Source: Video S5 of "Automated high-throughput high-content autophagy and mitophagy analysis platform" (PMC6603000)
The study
The authors build human induced pluripotent stem (iPS) cell lines that stably express the pH-sensitive Rosella reporter from the AAVS1 locus, and develop automated image analysis to stage and count autophagy and mitophagy structures.

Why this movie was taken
It is the overview of the mitochondrial reporter line (ATP5C1-Rosella, healthy control) in living culture; no drug treatment is stated. Rosella, targeted to mitochondria by ATP5C1, joins pHluorin (green, quenched in acidic surroundings such as the autolysosome lumen) to DsRed (red, stays fluorescent there). Overlap looks yellow; red without green marks reporter in an acidic compartment. The printed channel names EGFP and mRFP1.2 are the green and red channels. One panel, two-colour overlay; the methods say time-lapses are a single confocal plane on a spinning disk microscope. About 1 h 15 min, played at 25 fps; the printed clock starts at about -63 min and ends at about +11 min, and what its zero means is not stated. Frame interval not stated; some frames may be repeats. Scale bar 20 µm.

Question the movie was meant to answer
How do the mitochondria and any acidic, red-only structures look and behave over time in living iPS cells?

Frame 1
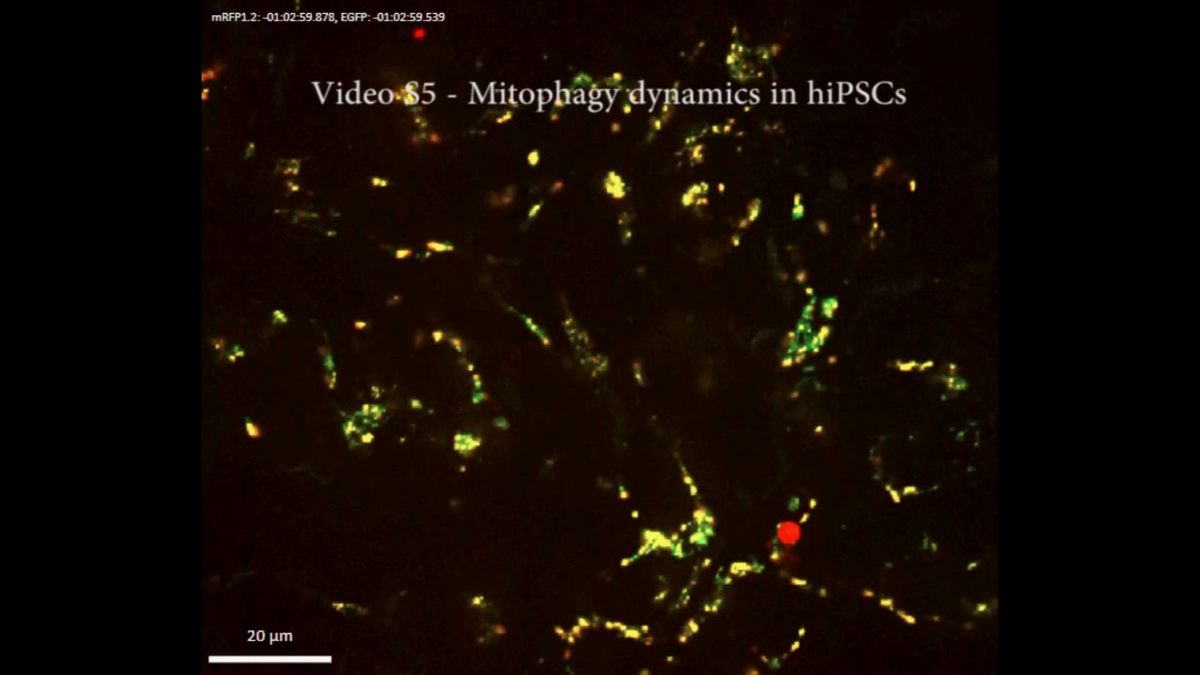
These are living human iPS cells whose mitochondria carry Rosella fused to ATP5C1, the gamma subunit of the F1 ATP synthase, which sits on the matrix side of the inner membrane. The matrix is mildly alkaline, so pHluorin and DsRed both fluoresce in a working mitochondrion. In mitophagy, an autophagosome encloses a mitochondrion and fuses with lysosomes; acid quenches pHluorin while DsRed, which also resists the proteases, persists. The movie asks how often and where such DsRed-only bodies occur without a stated trigger, and how they behave.

At this moment most of the reporter is in non-acidic mitochondria, since nearly all structures carry both signals. They are short rods and grains, gathered in clumps or strung in arcs around dark areas that are probably nuclei; in other work, pluripotent cells also keep fragmented, perinuclear mitochondria and rely heavily on glycolysis. Some clusters lean toward pHluorin, perhaps because newly made DsRed matures slowly.

Against this network, one round DsRed-only body about 4 µm wide lies beside a chain of mitochondria, with fainter ones next to it, and a smaller one sits far away. They fit acidic compartments holding mitochondrial protein. The large one far exceeds a single mitochondrion, so it probably pooled several deliveries, though engulfed debris from a dead neighbour is possible.

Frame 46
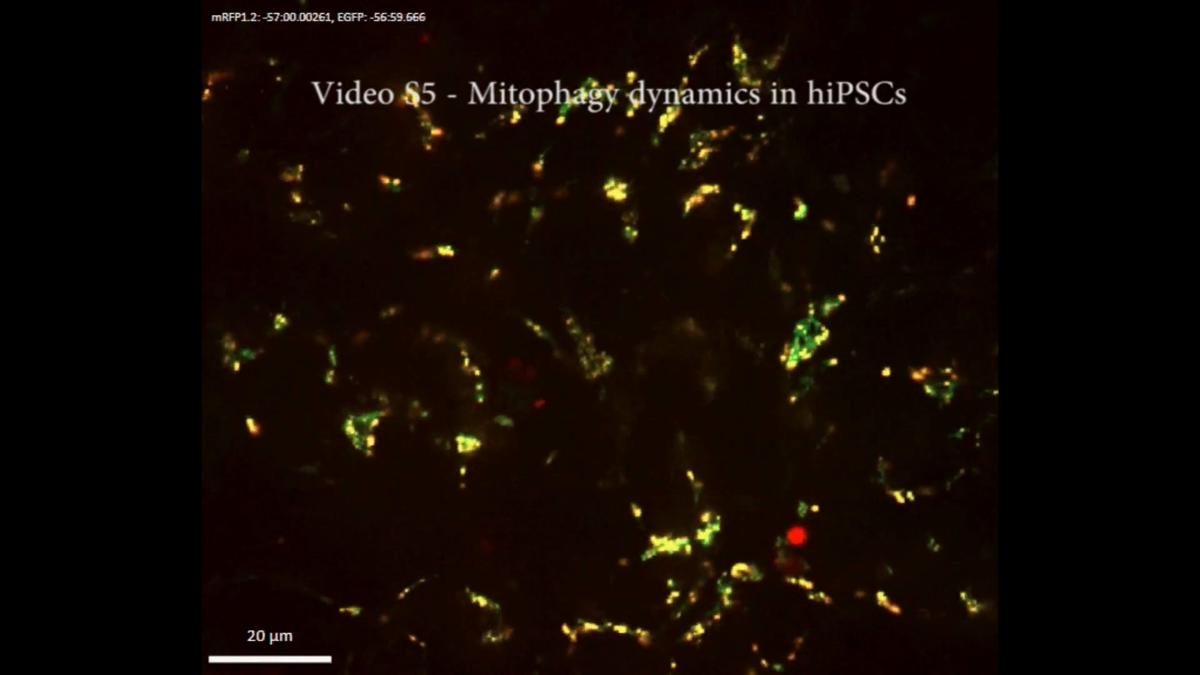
The cells keep rearranging their mitochondria while their DsRed-only bodies persist, so over these six minutes the system shows local traffic more than new mitophagy. Individual mitochondria shift by a few micrometres, and chains bend and break up: a rod at the edge of one cluster ends as a separate grain with a gap behind it. Motor transport along microtubules, perhaps with some fission, could produce this, though in a single plane a piece can also simply leave focus. The larger perinuclear clusters hold their places, so each cell keeps its overall layout.

The large DsRed-only body stays round and pHluorin-negative, moving only about a micrometre or two and ending slightly smaller in section. The distant small one fades gradually, while faint DsRed-only bodies become visible near an arc of mitochondria. Cells or organelles shifting through the focal plane probably explain all three better than rapid digestion or new acidification, since no mitochondrion can be followed losing pHluorin in place.

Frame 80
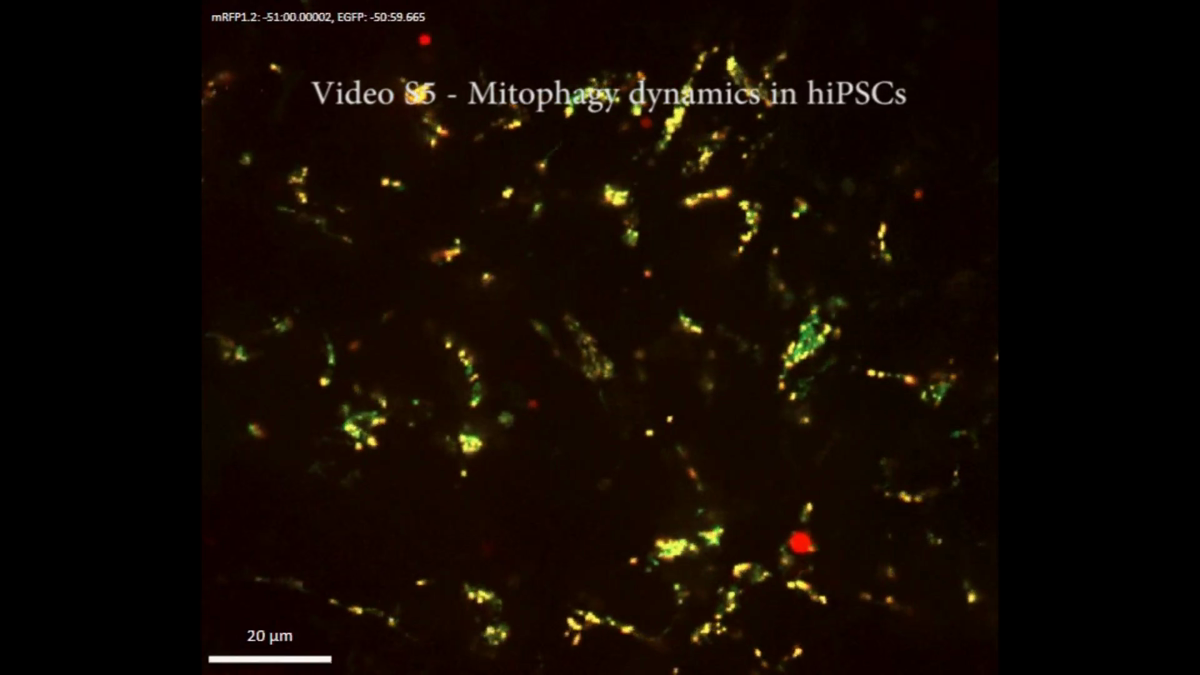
The cells bring an acidic body alongside their mitochondria without any visible uptake, while transport keeps reshaping the network. From about -54:00 a DsRed-only body becomes visible beside the upper arc, and by -53:15 it lies against the lower end of the arc's right limb and remains there. The limb keeps pHluorin, so this fits a lysosome-mitochondrion encounter better than delivery. The small distant body recovers from barely visible to strong, with a brief dip near -51:15, while the faint bodies beside the large one and a dim central group fade; these changes look like movement through focus.

One lone round grain at the upper right is a better mitophagy candidate. Its pHluorin is only about half its DsRed, well below most mitochondria, and falls to roughly a third by -51:00 as it dims. Partial acidification would fit, though focus could also contribute.

The large body stays pHluorin-negative, and a grain with both signals touches its edge at the end. Among the mitochondria, a lone grain near one cluster moves 2 to 3 µm outward as a beaded line becomes visible behind it, as if a thin tubule were being drawn along a microtubule. Elsewhere, a bent clump straightens into a rod.

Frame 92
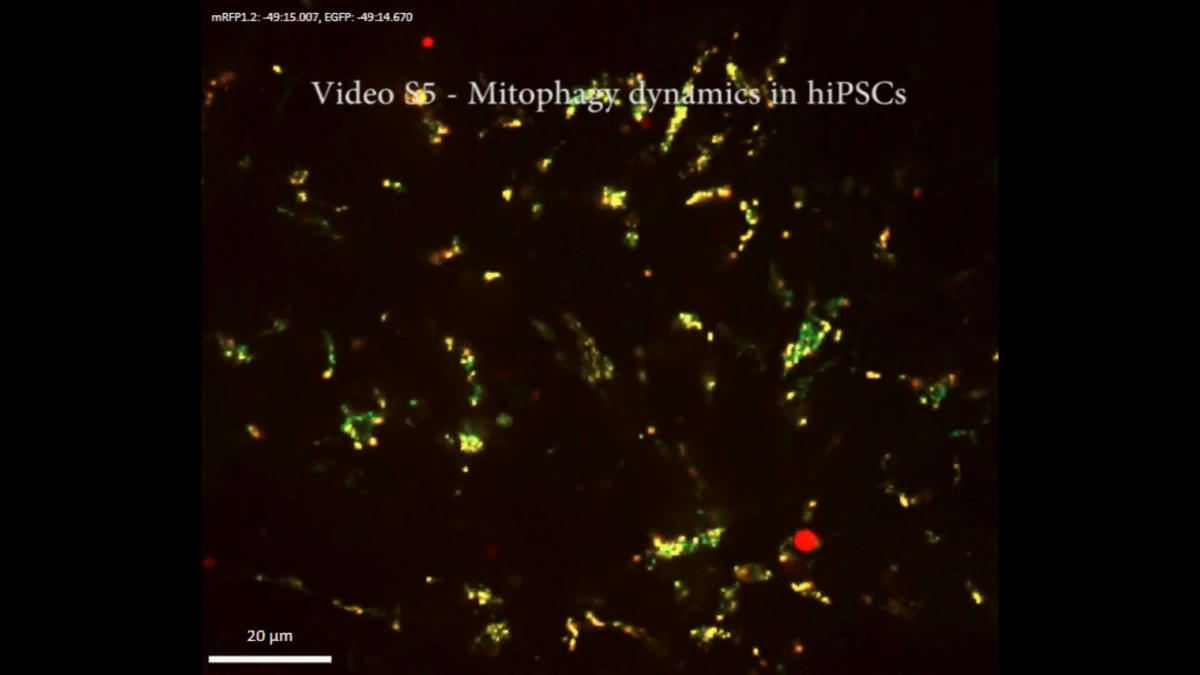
The cells keep repositioning small mitochondria while their large acidic compartments barely change, and one small grain shifts further toward DsRed without completing the change. The lone round grain at the upper right dims, and its pHluorin falls to about a quarter of its DsRed by -49:15. That would fit progressive acidification, but it is also fading, so a move out of focus is possible.

In one perinuclear group, two neighbouring clumps become linked into a nearly continuous band. Elsewhere, a grain with both signals appears abruptly about 2 µm beyond a cluster and stays there. Near the centre, two separate grains draw slightly closer, and one fades almost completely within about 15 seconds without leaving a DsRed-only remnant. Short motor-driven movements could explain these shifts, but focus changes could also produce the sudden arrivals and losses, and contact alone does not show fusion.

The large DsRed-only body shifts about 1 µm and stays pHluorin-negative, and its earlier contact with a grain brings no visible uptake. A faint body beside it becomes visible again while the one at the upper arc dims. That reappearance favours movement through the focal plane over digestion.

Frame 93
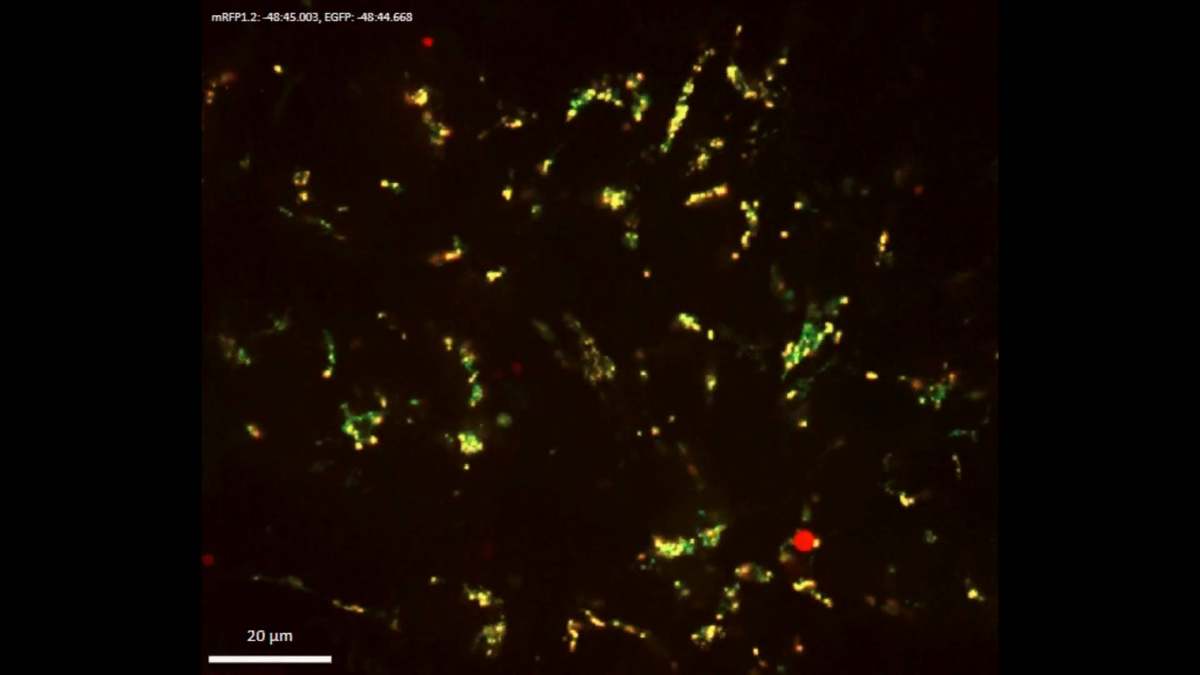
Over these thirty seconds the cells mostly hold their mitochondria in place, with only micrometre-scale shifts within chains and clusters. Near the centre, the grain that had almost vanished by -49:15 is visible again at the same spot, so its loss was a passage through focus and not digestion. The lone upper-right grain is still strongly DsRed-leaning and dimmer, so its candidacy is unresolved.

The upper arc, now clear of the title, still keeps both signals around a dark, probably nuclear area. The nearly continuous perinuclear band described last time again shows a gap between its two clumps, so that link was probably brief contact or a focus effect.

The large DsRed-only body remains round and pHluorin-negative, which fits a persistently acidic interior. The grain at its edge is bright and keeps its pHluorin, so this is contact without evidence of delivery. The faint body beside the large one and the one near the upper arc both dim, again without a traceable change in a mitochondrion.

Left of centre, one faint DsRed-only spot disappears as another becomes visible about 5 µm away. Motor transport of a single lysosome-like body could cover that distance, but two bodies crossing the focal plane would look the same.

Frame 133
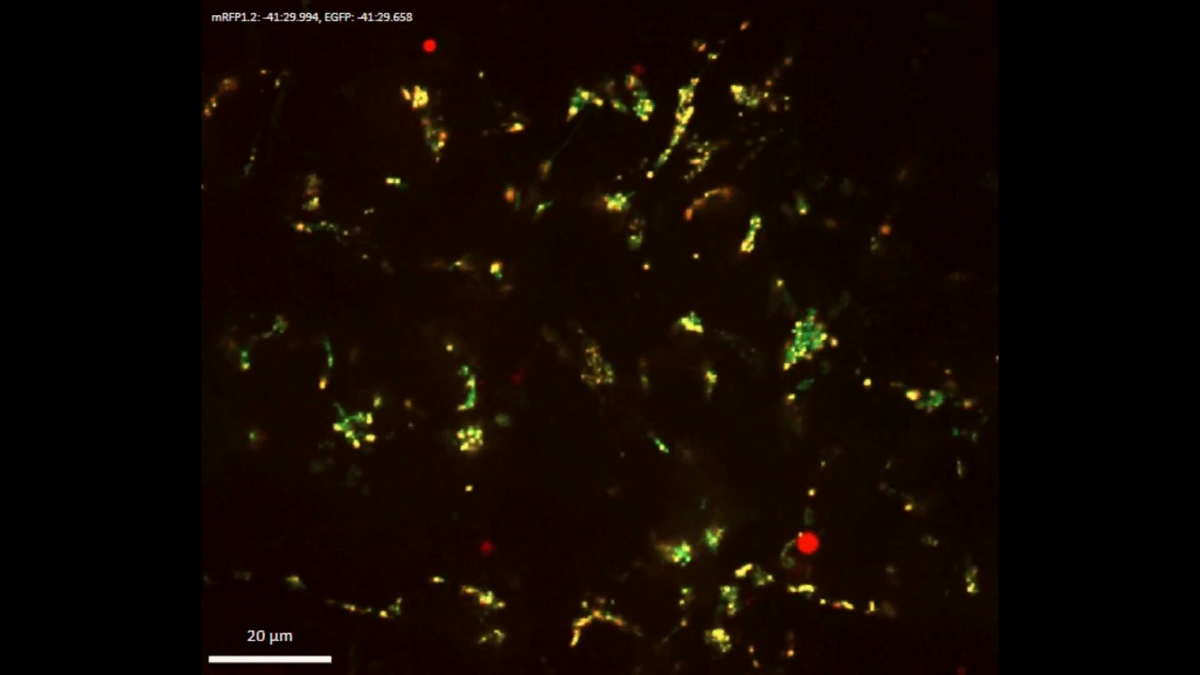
The cells' large acidic body now shows directly that it can leave and re-enter focus: from about -45:00 it dims to roughly 70% and its section narrows from 4 to about 3 µm, then it recovers by about -42:30. It stays pHluorin-negative, and digestion would not reverse. The grain at its right edge disappears by -45:00 without visible uptake, while another small mitochondrial grain becomes visible at its upper edge and keeps pHluorin. A small DsRed-only body, perhaps the earlier one, is now beside the upper end of the upper arc's right limb from about -43:45.

Two mitochondrial structures also shift toward DsRed, though neither becomes DsRed-only. Right of the upper chains, a rod bends into a thin arc, and its pHluorin-to-DsRed ratio falls from almost 0.9 to about 0.6 in the last minute or so as it dims. Farther right, the upper part of a short chain becomes a round, DsRed-leaning spot, which is the better mitophagy candidate. The earlier lone grain regains some pHluorin at -48:30, then fades. Matrix pH changes or unequal focus remain possible for all three.

The distant upper body grows larger in section and brighter, and another brightens at lower left. The large right-hand cluster loses its projecting arm and compacts, while the two perinuclear clumps separate further.

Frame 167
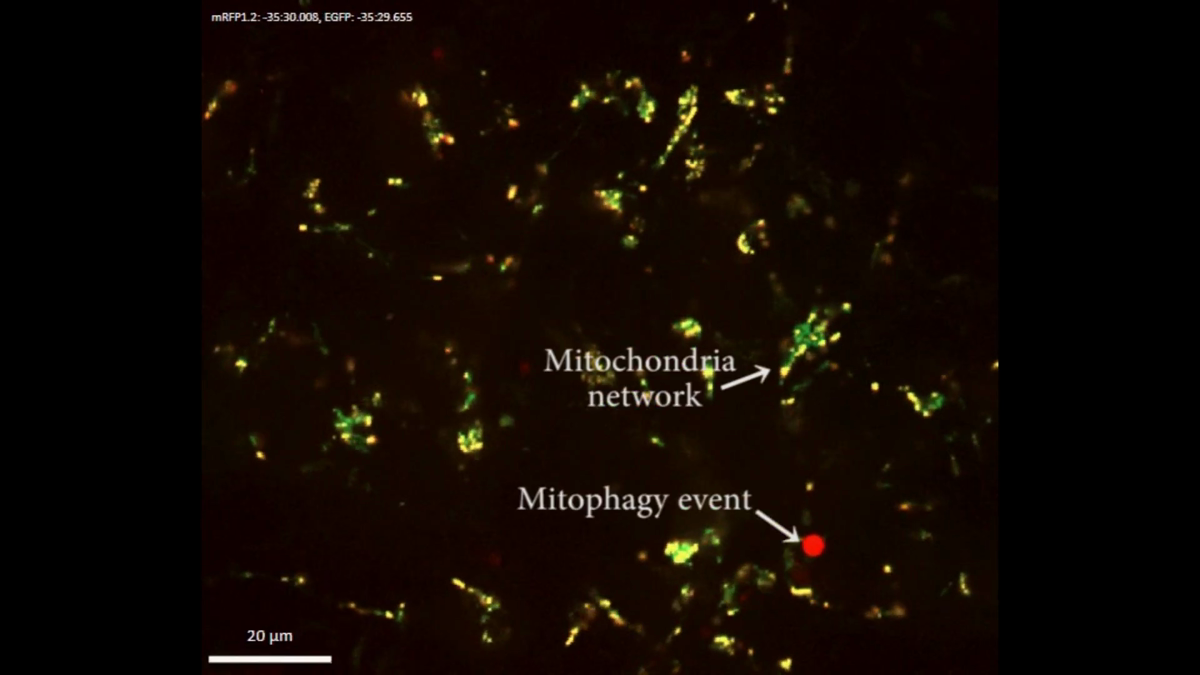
The cells keep reshaping their mitochondria, and neither mitophagy candidate from the last note matures. The DsRed-leaning arc recovers part of its pHluorin by about -40:30, then fades away without leaving a DsRed-only body, while the spot farther right gives way to a short chain that still carries pHluorin. My earlier reading of that spot as the better candidate now looks weak; a focus or transient pH change is more likely.

The body labelled "Mitophagy event" has been present, DsRed-only, since the start, so it is probably a mature mitolysosome rather than a delivery caught in progress. The small mitochondrial grain stays at its upper edge until about -39:15 and then lies clear of it, still carrying pHluorin, so the two met and parted without delivery. The upper body stays bright for five minutes, then shifts and nearly disappears within one, too abruptly for digestion; it probably left focus. The small body by the upper arc remains beside it until about -36:45.

The labelled network, recently compacted, spreads again as grains and short rods extend from its edges. Above it, a short mitochondrial chain curls into a crescent that keeps both signals, arguing against acidification there.

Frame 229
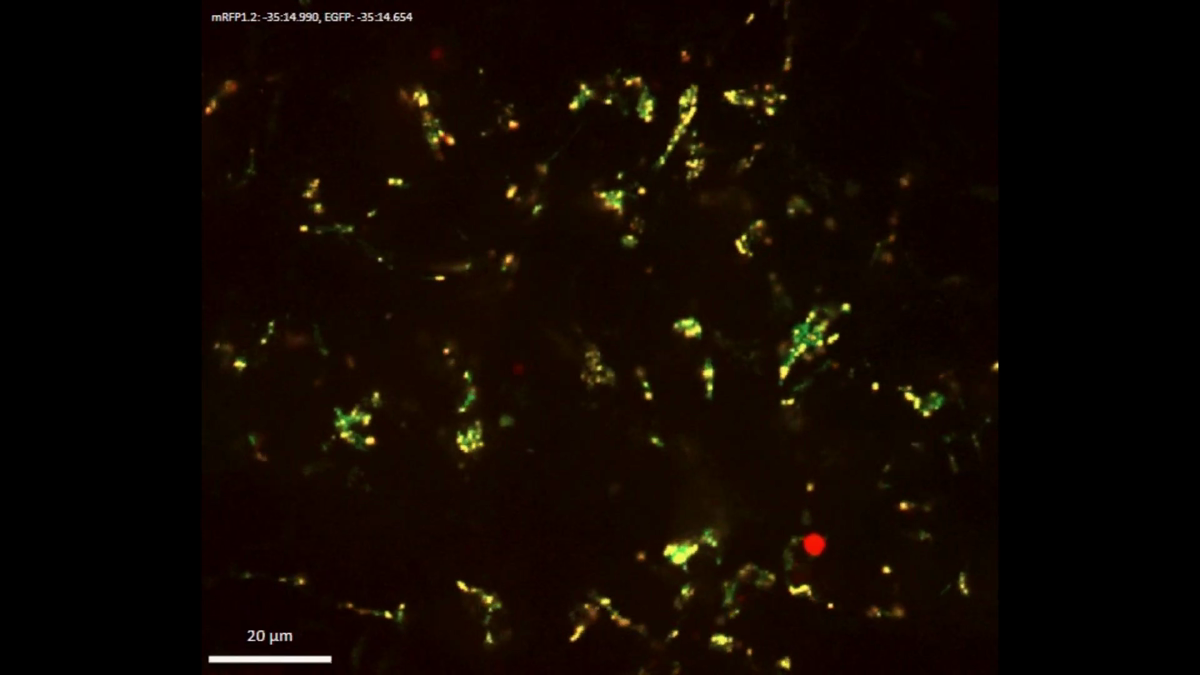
In this one 15-second step the cells mostly hold their layout, so the changes set an upper limit on how fast mitochondria move here: about 1 to 2 µm. Near the thin chain at upper left, a grain appears to have moved roughly that far, which is within reach of motor transport. The mitochondrial crescent above the labelled network opens into separate grains that still carry both signals, so its curl was probably a passing shape rather than enclosure by an autophagosome. The network itself stays spread.

The large mitolysosome-like body remains round and pHluorin-negative. A thin mitochondrial thread beside it now curves toward its upper edge, without visible uptake. The faint DsRed-only bodies beneath it and at lower left dim together, while another, left of centre, only shifts about 1 µm. Simultaneous losses this quick favour bodies leaving the focal plane over digestion, and no mitochondrion can be seen turning DsRed-only.

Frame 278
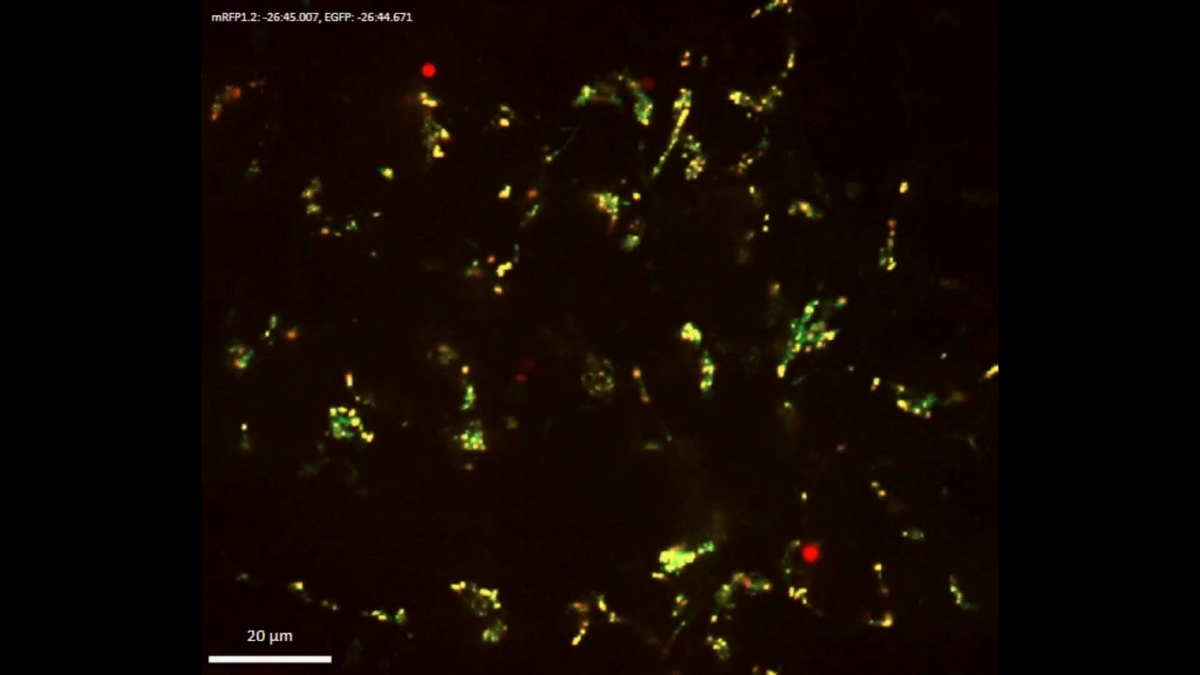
The cells' large acidic body leaves and re-enters focus in this interval, the clearest sign yet that its fading is not digestion. From -29:30 to -28:30 its sharp disc dims to little more than half and turns blurred, and its section falls from about 4 to under 3 µm; it then recovers most of its brightness by -27:30, still pHluorin-negative. Lysosomal breakdown would not reverse within two minutes.

The upper DsRed-only body follows its own course. It brightens within about a minute, stays strong until -30:45, is almost lost by -30:15 as its faint remnant lies about 3 µm closer to the neighbouring mitochondrial chain, and returns in one step at -28:45. It comes back while the large body is dim, so the whole field did not simply shift focus; each body probably moves in depth. The small body at the upper arc is again visible beside the limb.

Among the mitochondria, the thin upper-left chain breaks into separate grains, the opened crescent spreads into a line, and two clumps near the centre almost join in the last step. The dim central group now forms a ring about 5 µm wide, perhaps around a vacuole. The ring keeps both signals, so it gives no evidence of mitophagy.

